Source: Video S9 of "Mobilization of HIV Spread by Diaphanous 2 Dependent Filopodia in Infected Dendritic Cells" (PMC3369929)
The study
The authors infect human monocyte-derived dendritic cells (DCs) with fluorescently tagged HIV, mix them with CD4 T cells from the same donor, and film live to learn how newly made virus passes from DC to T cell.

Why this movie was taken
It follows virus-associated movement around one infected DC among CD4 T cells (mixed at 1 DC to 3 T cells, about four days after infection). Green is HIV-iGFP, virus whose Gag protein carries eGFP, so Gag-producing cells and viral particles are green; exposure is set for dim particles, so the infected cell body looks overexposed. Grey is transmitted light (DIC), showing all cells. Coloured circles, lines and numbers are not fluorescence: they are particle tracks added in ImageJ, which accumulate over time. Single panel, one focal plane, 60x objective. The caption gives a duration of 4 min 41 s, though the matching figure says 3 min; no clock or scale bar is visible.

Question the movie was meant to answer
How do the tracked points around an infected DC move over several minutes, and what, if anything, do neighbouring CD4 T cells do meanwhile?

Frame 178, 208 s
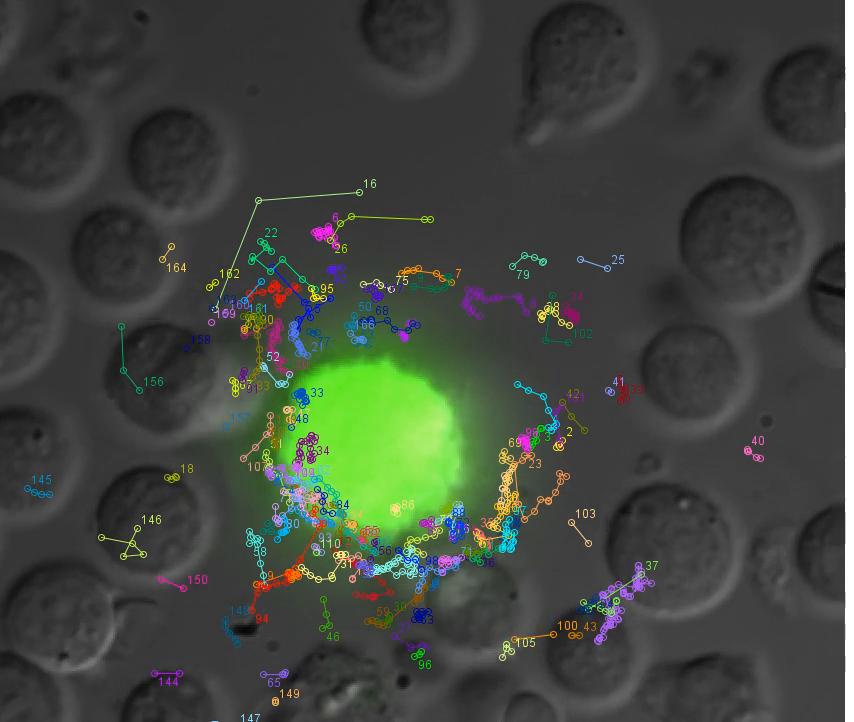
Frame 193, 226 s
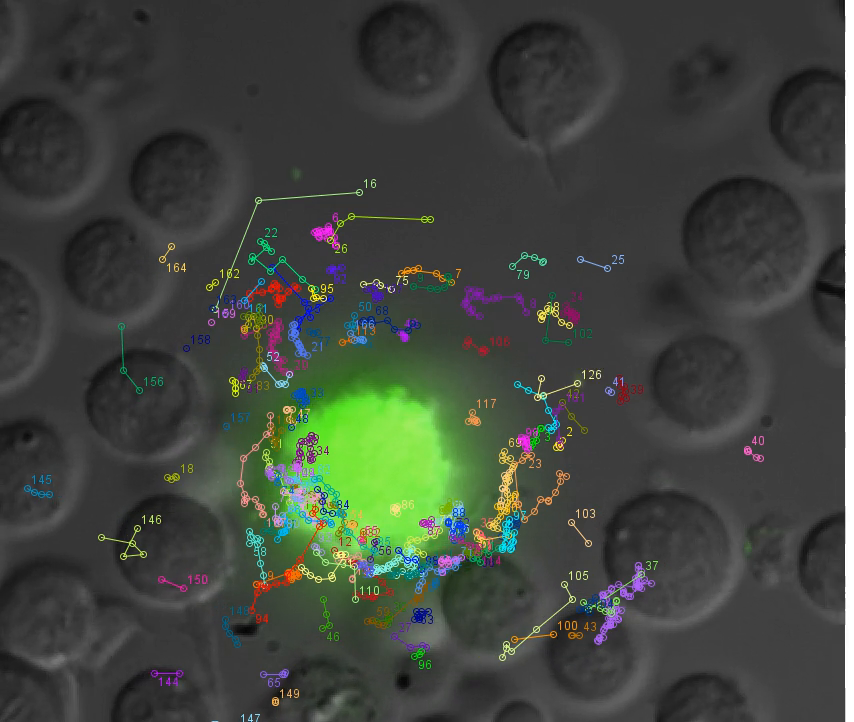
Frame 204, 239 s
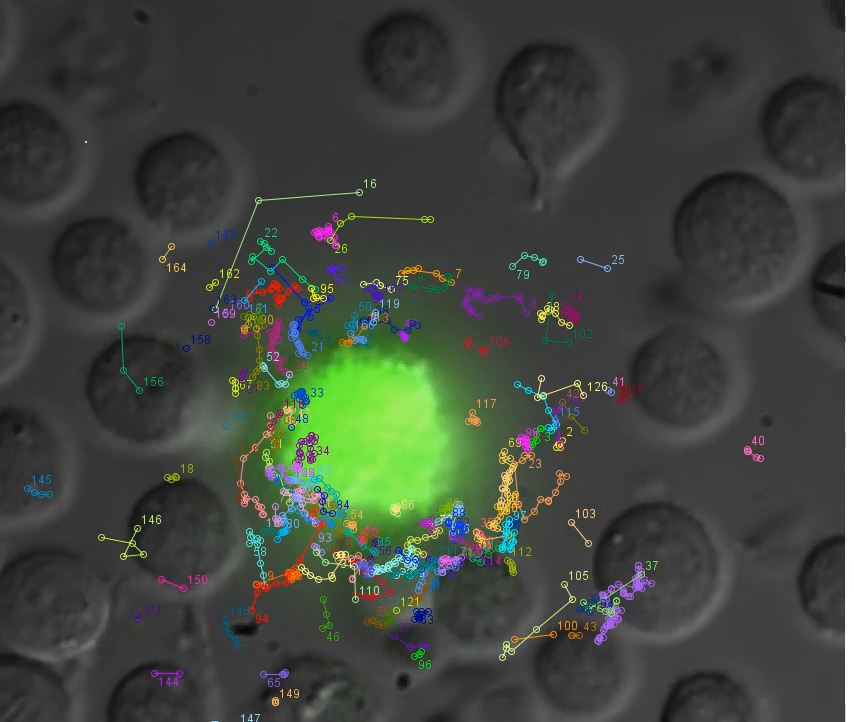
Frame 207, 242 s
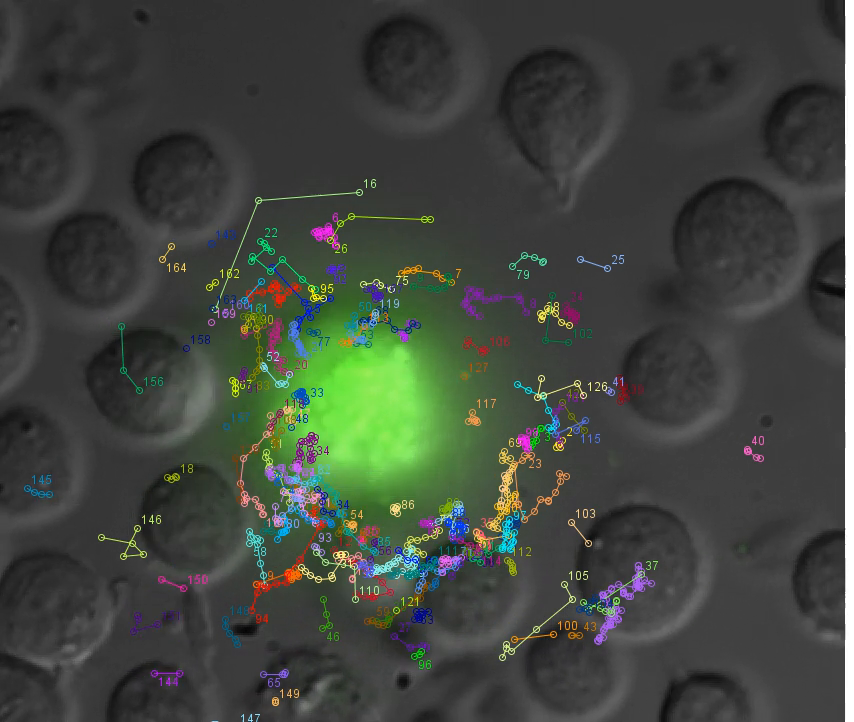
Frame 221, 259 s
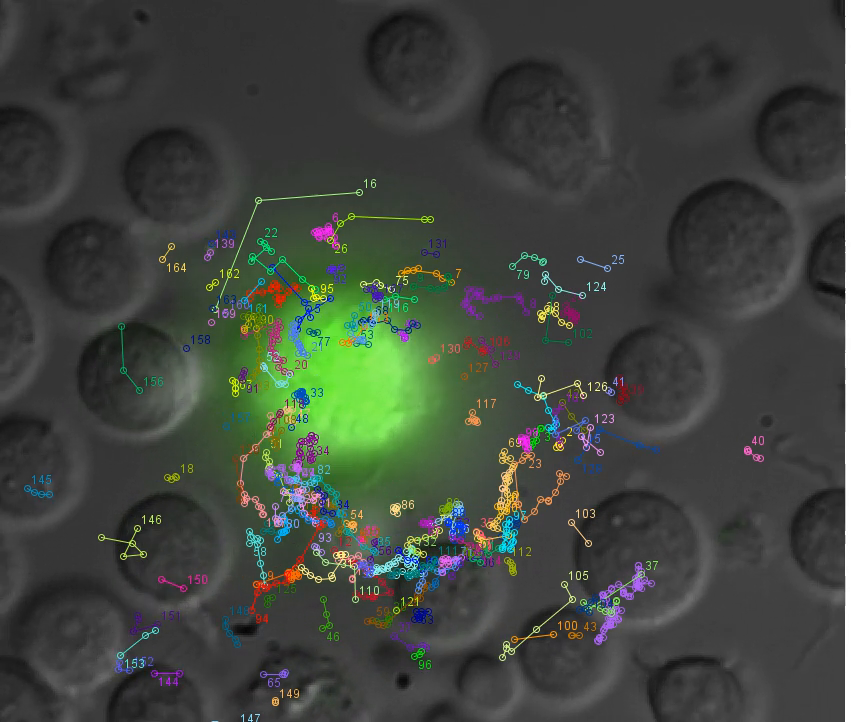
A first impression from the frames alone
The DC cluster may twist back and forth as well as translate. Late in the movie, separate objects circulate the same way round the DC. The left-flank T cell goes up, 139 and 140 run up and over, 142 arcs across the top and then down, 136 steps down the right flank, and the lower T cell shifts to the lower-left flank. All of this is clockwise. Earlier (about 205-226 s) the left-flank T cell and 107 run down the left side, the opposite sense. A DC that rolls or twists with its processes would sweep attached virus along smooth arcs, which could explain runs otherwise read as transport along filopodia. This is inference: the right-flank pale body seems to keep its place, and 135 does not clearly fit.

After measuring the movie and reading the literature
One infected dendritic cell twists back and forth
In one filmed HIV-producing dendritic cell, the cell body turns back and forth by tens of degrees over a few minutes, and many of the virus spots and two of the three T cells tracked beside it swing the same way at the same times, so part of their curved motion may be the whole cell turning; what drives the turning is not known.

This rests on one cell. In three other movies measured there was no clear repeat: a mutant-virus DC without T cell contact turned only 7 degrees in 38 s, an uninfected DC was ambiguous, and the U937 measurement failed. What drives the turning, and whether tethers transmit it, could not be tested.

The first reader suspected that the DC twists. Overlays hide its rim in the main movie, but Video S10 is the same recording with few overlays, and there the rim texture can be read. A kymograph of texture against angle shows parallel bands bending together. The rim drifts clockwise by about 26 degrees to frame 136, turns back 34 by frame 161, returns about 9 by frame 171, turns counter-clockwise 25 by frame 201, and finishes clockwise by 46-50 over frames 211-240. At frames 136-151, eight of eight sectors give -20 to -24 degrees, which translation cannot produce; the background does not rotate. Frames 199-222 are defocused and not trusted, and inner texture disagrees with the rim in some stretches, so some rolling is likely.

The periphery partly follows. Of 68 particle tracks, 50 share the DC's sign of rotation, and 21 of 25 when the DC turned more than 4 degrees (Spearman 0.57; 0 of 220 time shifts as high). The link is strong after frame 135 and weak before it (rho 0.69 against 0.36). Points 107, 139, 140 and 142 move as the reader said; 135 does not clearly fit. Of the three neighbouring T cells that the authors tracked, two swing out and back with the DC, and adding rotation improves prediction of their paths, though much of the lower cell's motion stays unexplained. The third moves against the DC at frames 123-153, and the model makes it worse. A pale body on the right seems to stay put. So the DC turns, but the cluster does not turn as one.

The paper reports reversing arcs, pivoting filopodia and T-cell repositioning and plots these tracks in Fig 3E-F, without considering body rotation in the parts read. The nearest opened outside paper concerns filopodial shafts spinning on their axis. What is left as new is the measured turn of one DC body and its coincidence with neighbouring motion. Its main use is as a caution: in such films, particle and T-cell motion should also be measured in the DC's turning frame.

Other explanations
1. Filopodia pivot or carry virus on a DC that does not turn. For: the paper reports pivoting arcs; slopes above 1 leave extra motion; early particles follow poorly. Against: the rim itself turns. As sole cause of the late shared motion 0.1; as an added contribution very likely.
2. DC translation or centring error. For: the DC moves over 100 px; both measures use a segmented centre. Against: same-sign shifts all round the rim, which translation cannot give. 0.03.
3. Stage, flow or camera rotation. Against: background rotation at most 0.6 deg; distant T-cell tracks compact. 0.02.
4. Out-of-plane rolling mixed in. For: defocus at f199-222, inner and margin disagreement in several stretches, slopes above 1. About 0.5; modifies the reading.
5. T cells crawl and twist the DC. For: T1 and T2 move with it. Against: T3 moved the other way at f123-153. About 0.35 as driver; untested.
6. Common cause without attachment, such as local fluid motion turning DC and neighbours together. Against: distant cells do not circulate; close to the DC not excluded. About 0.1.

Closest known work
Nearest opened outside work: PMC8960877 (passages read), filopodia rotate and coil by twist of their actin shaft. Same: rotation around cells with filopodia, with overall cell movement named as a complication. Differs: axial spin of single filopodia, not a cell body turning. PMC3369929 (source, opened): same recording and same tracks, read as filopodial activity. Seen only as abstract openings: PMC4652184 (Slit2N and DC filopodia in HIV transfer) and PMC4549951 (T-cell shape during DC contact). Left as new: a measured back-and-forth turn of one DC body, coinciding with virus-spot arcs and with the swing of 2 of 3 T cells. Five searches found no report of this; the last two returned mostly unrelated papers, so absence from print is weakly supported.

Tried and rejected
Tracking on the main movie alone: links only short runs and overlays hide the rim; replaced by Video S10 for the rim. First polar script returned nothing, rewritten. Two tracks at f201-206 near the rim disagree and may be mislinked labels; they were kept in the statistics. A net rotation for the whole movie was rejected because of defocus at f199-222. A rigidly rotating whole cluster was rejected: T3 and apparently the pale right-flank body do not follow. The U937 measurement failed (correlation about 0.4, centre lost).

